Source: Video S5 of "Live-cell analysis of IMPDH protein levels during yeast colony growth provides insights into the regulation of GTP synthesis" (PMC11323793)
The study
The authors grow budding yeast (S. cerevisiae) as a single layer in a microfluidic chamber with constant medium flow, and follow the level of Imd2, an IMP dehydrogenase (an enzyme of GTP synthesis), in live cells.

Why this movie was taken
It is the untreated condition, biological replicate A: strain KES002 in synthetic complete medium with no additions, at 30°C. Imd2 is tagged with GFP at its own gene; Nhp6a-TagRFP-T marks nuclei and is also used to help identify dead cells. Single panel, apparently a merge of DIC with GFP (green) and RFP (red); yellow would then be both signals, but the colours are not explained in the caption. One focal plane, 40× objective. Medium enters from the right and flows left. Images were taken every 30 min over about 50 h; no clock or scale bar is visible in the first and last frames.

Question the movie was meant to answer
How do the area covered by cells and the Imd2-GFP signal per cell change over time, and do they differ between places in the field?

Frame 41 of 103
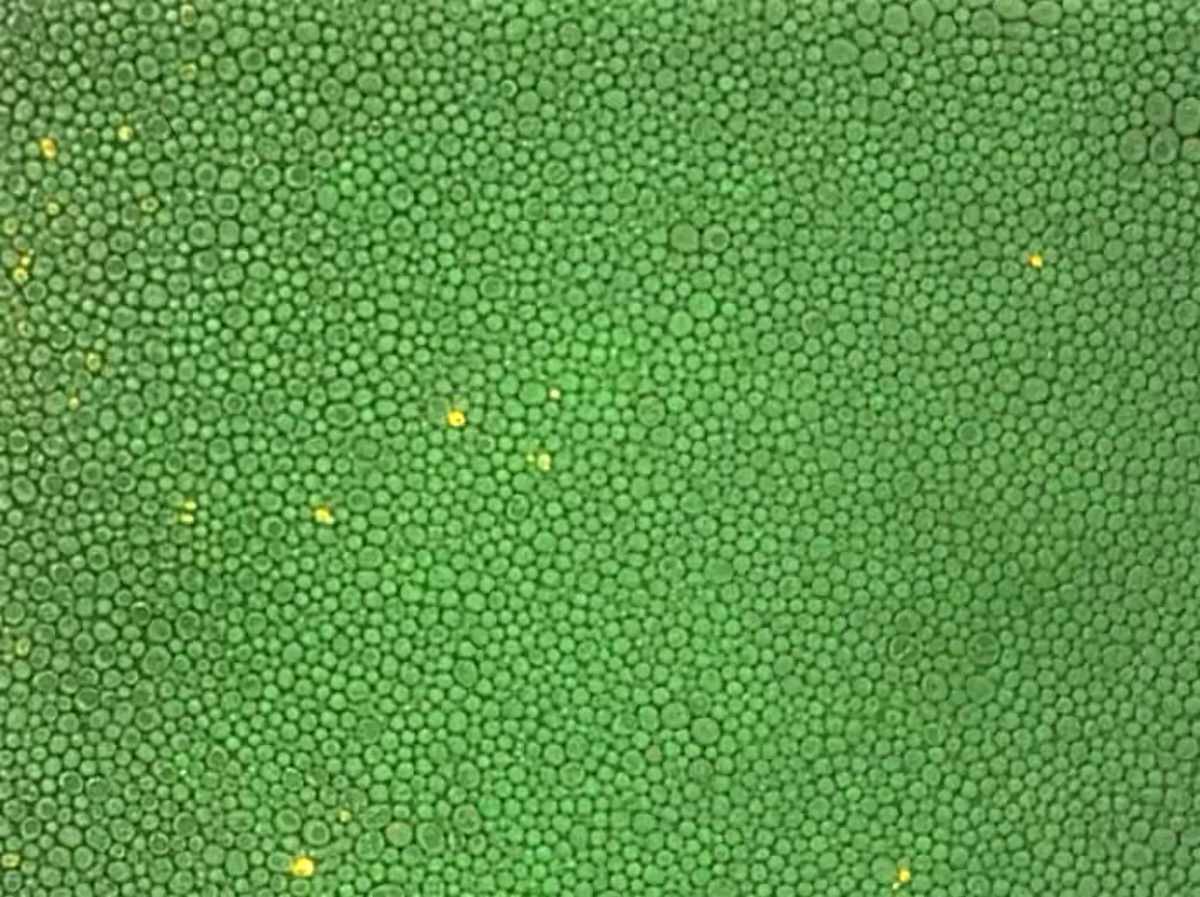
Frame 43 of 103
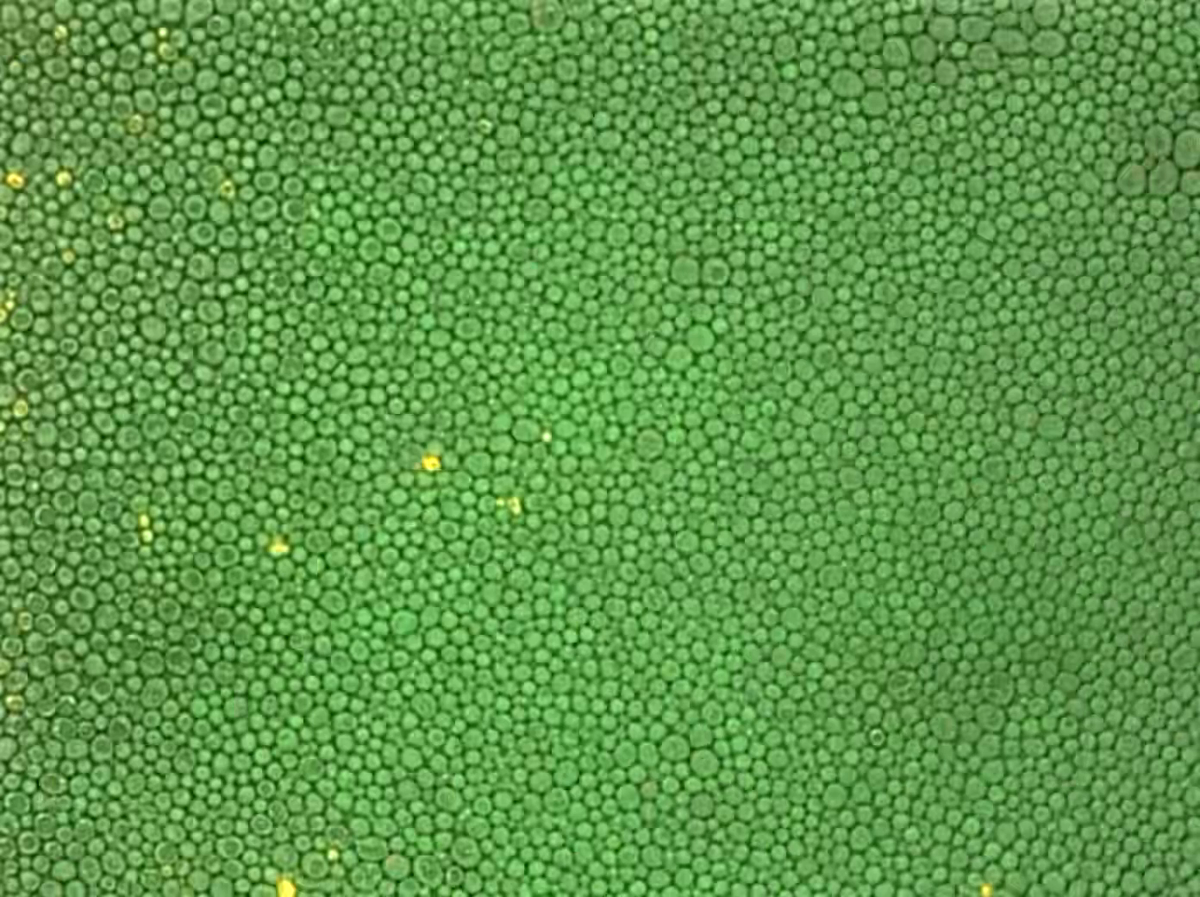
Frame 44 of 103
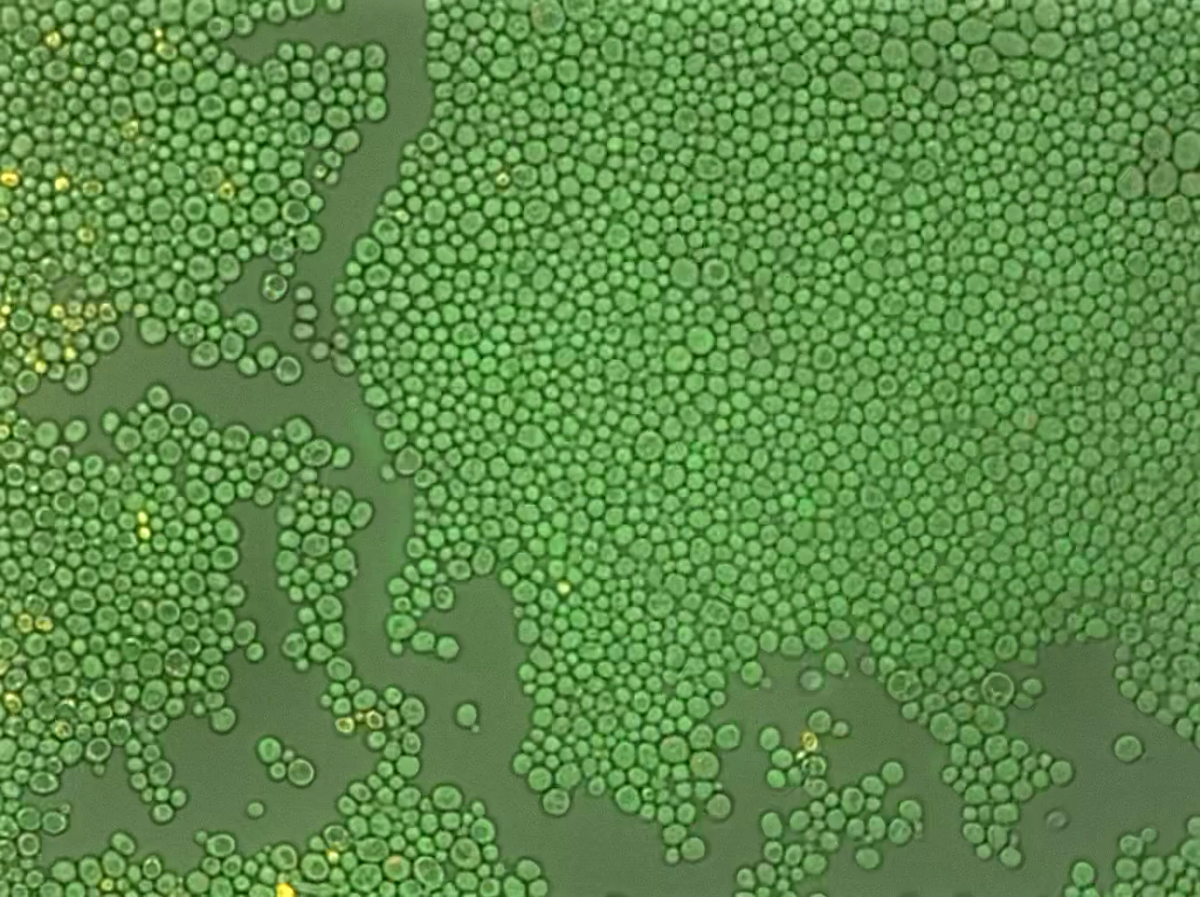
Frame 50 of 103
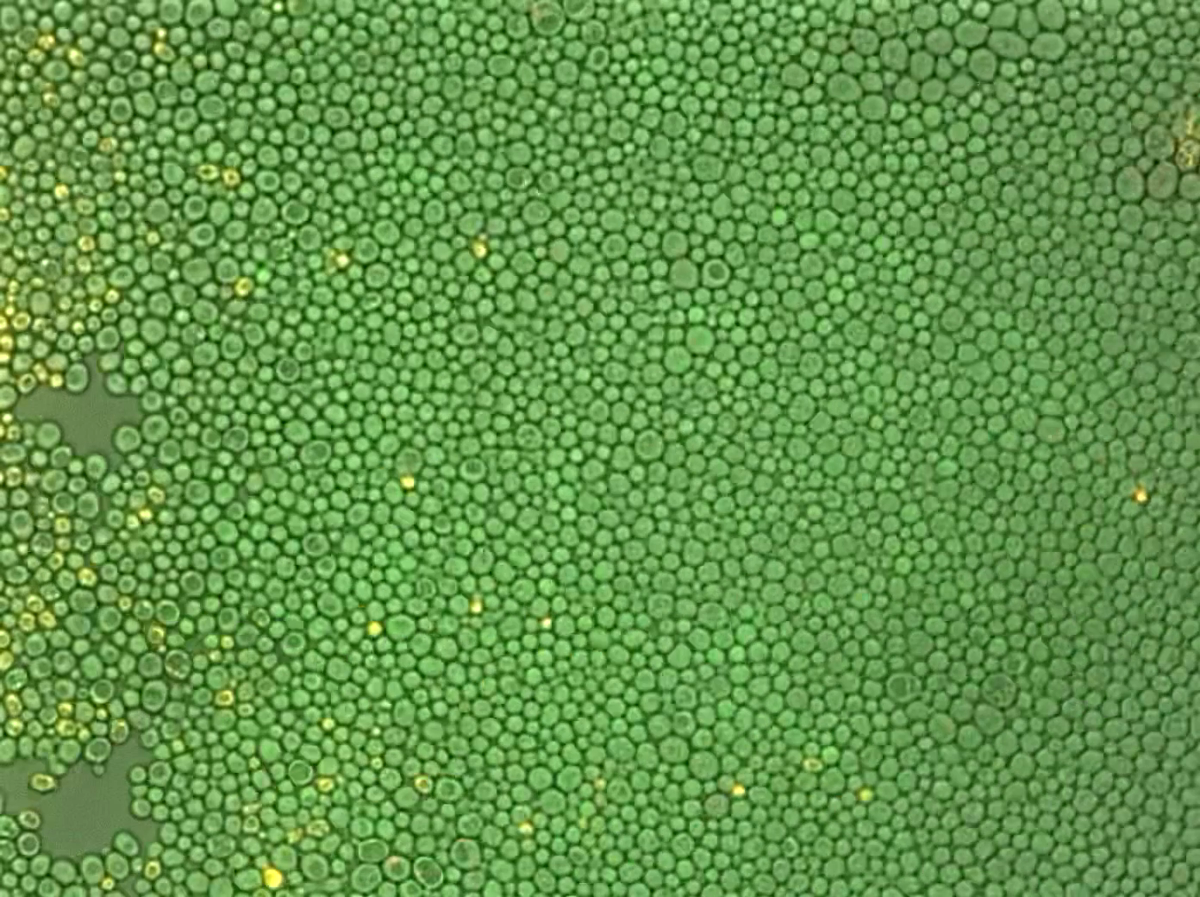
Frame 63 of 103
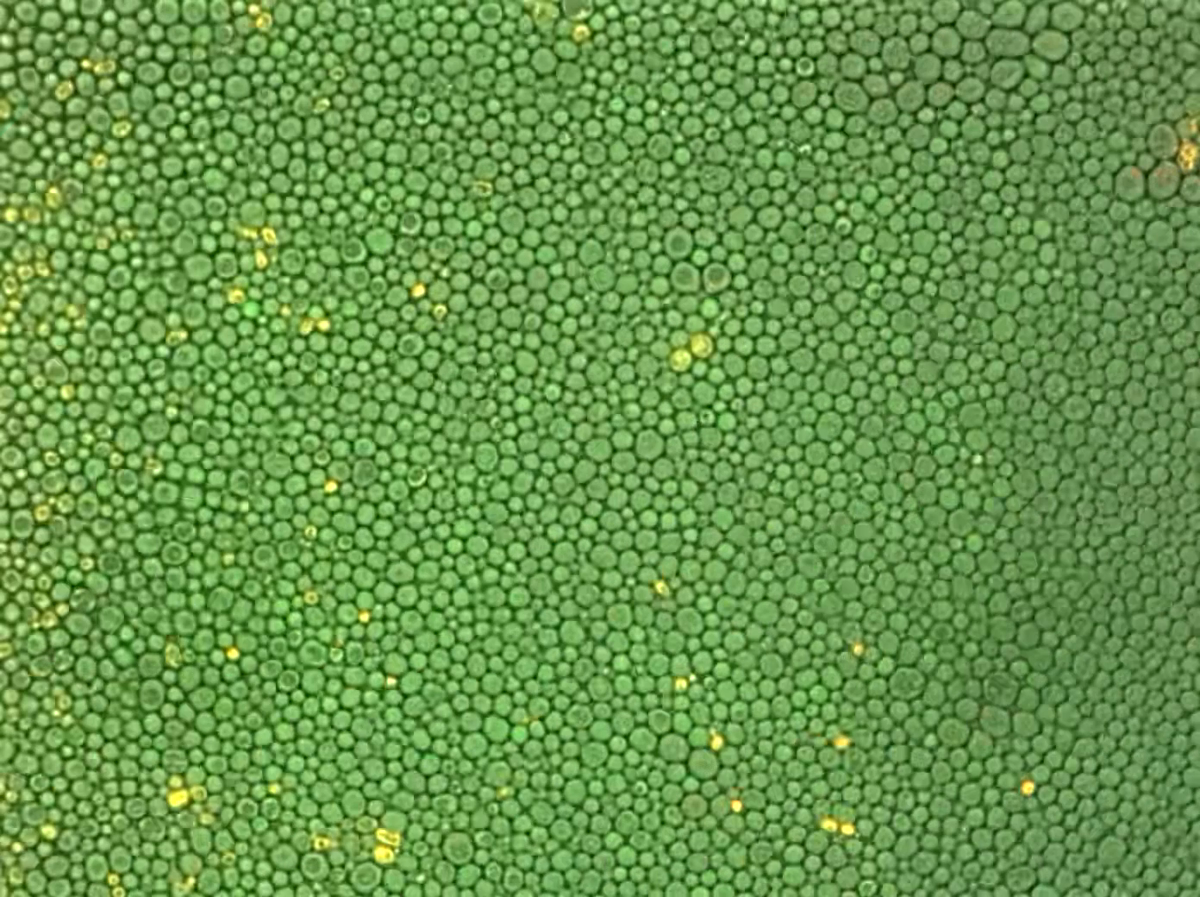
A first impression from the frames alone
Downstream cells stay nearly arrested although space is open. Seen: several cells beside gaps hardly move, enlarge or bud for about 2.5 h, and the gaps shrink mainly because the upstream sheet pushes in. Before the rupture, cells in this part already look more hollow or granular and some are dying (frames 35-43), which weakens damage as the sole cause. Inference: depleted or conditioned medium, not lack of space, limits their growth. Yet their Imd2-GFP stays only slightly below that of mid-field cells.

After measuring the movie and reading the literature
Far-downstream yeast barely grow although space opens
When a tear opened free space in a crowded yeast layer, most cells at its far-downstream edge stayed put for about two hours, only 1 of 10 free-standing cells made a new bud, and the hole was filled by cells advancing from the inlet side.

Cause is untested: nothing in these movies tracks flow or medium composition, and there is one rupture. What is seen is narrower and holds up.

Budding yeast fed from the right had filled the chamber when the layer tore between frames 43 and 44. The hole closed from the inlet side: empty area fell from 14.8% to 2.7% by frame 49 while the leftmost sixth opened slightly, 9.4 to 12.0%. Of ten free-standing downstream cells, one made a new bud, after about two hours. A six-cell clump changed by -1% in area over two hours. Of gap-edge cells in the leftmost strip still beside space after an hour, 34 of 40 were unchanged, against 6 of 15 at the upstream end; half an hour earlier the contrast was weaker, 29 of 38 against 14 of 25. The one free-standing upstream cell budded, and at least two mid-gap cells enlarged buds. I could not make a full bud census of touching cells.

So free space was not enough to restart these cells. I tested whether never-crowded cells also stop as the sheet approaches. In the guanine movie they do: 2 of 19 components grew by more than 5% per half hour, and vacuoles swelled. In the main movie the evidence is weaker than I first wrote: 19 of 41 still grew, so cells slowed rather than stopped. In S1, S6 and S7 most kept growing (39/59, 45/70, 20/30), and S3 is uncertain (4/10). Coverage in view therefore does not predict arrest; mass outside the field or flow may matter, which is inference.

The reader's reading, depleted or conditioned medium, is plausible but unproven. The authors say the tear admitted medium. If that reached the left, depletion cannot be current, and a recovery lag or quiescence is needed; if not, depletion suffices. Dying cells contribute: yellow area in the left strip rises mainly after frame 47, and some edge cells turn yellow in place. Small edge cells are occasionally lost (5 of 75), so some hidden budding is possible.

Imd2-GFP at downstream gap edges was about 25% below mid-field but similar to the upstream edge, on merged display values.

The paper shows the rupture (Fig 2C, S3, Video S5) and says distal cells become quiescent or senescent, but not this behaviour. A non-growing distal zone in one-side-fed yeast monolayers is already published (PMC6624017). What remains new is near-arrest with free borders, in ten cells and one event. Fresh medium from the downstream side, with a flow dye, would decide.

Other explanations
1. Recovery lag or quiescence with medium already restored (about 30% as the main reason in 44-49; a sub-case of the above). For: the paper's reading of the tear; one cell budded only after 2 h. Against or missing: no evidence that medium reached the left; the opening at the right edge had shut by 48.
2. Damage or dying cells (about 20%). For: yellow area in x<200 rises 0.14% (43) to 0.39% (48) and 0.97% (52); edge cells turn yellow in place. Against: most of the rise follows 47; S2 reaches 0.90% at 52 without a tear; none of the clump's six cells turned yellow by 49.
3. Budding with daughters washed away (about 10%). For: some small edge cells do vanish (5 of 75 edge peaks in x8-200 lie in gap at 49), and daughters detach early in the movie. Against: existing buds and clump members stay in place.
4. Imaging toxicity (under 5%): same exposure, upstream cells bud.
5. Duplicated frames (excluded): neighbours change.

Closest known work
PMC6624017 (opened) is nearest: one-side-fed yeast monolayers split into a growing zone and an arrested zone about 400-500 micrometres from the front at 2% glucose, through glucose uptake. Same: non-growth far from the inlet. Left as new: near-arrest of cells with free borders after a chance tear, and, in the guanine movie, of cells never crowded.
PMC11323793 (source, opened): states distal quiescence, not this.
PMC11809470 (abstract only): confinement pressure inhibits yeast growth, the rival weakened here.
PMC12642563, PMC8754142 (abstracts only): uneven restart after starvation; related to a lag.

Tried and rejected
Pre-rupture 'halt' in the main movie: withdrawn, now slowing only. Row-wise edge tracking: left-edge values are a border artefact. Filled-hole areas and windows entered by neighbours (frame 50 for the clump, 49-50 for the single cell) discarded. Long-lag pattern match weakly separated bands (44-49: 0.51 in x<200, 0.47 to 0.35 in x200-400). Numbered cells include some double peaks and border artefacts, so automatic counts are approximate. The GFP fall at 43-44 is graded with distance but still seen 200-320 px from the gap (67.6 to 62.7), so stray light or scaling may contribute.

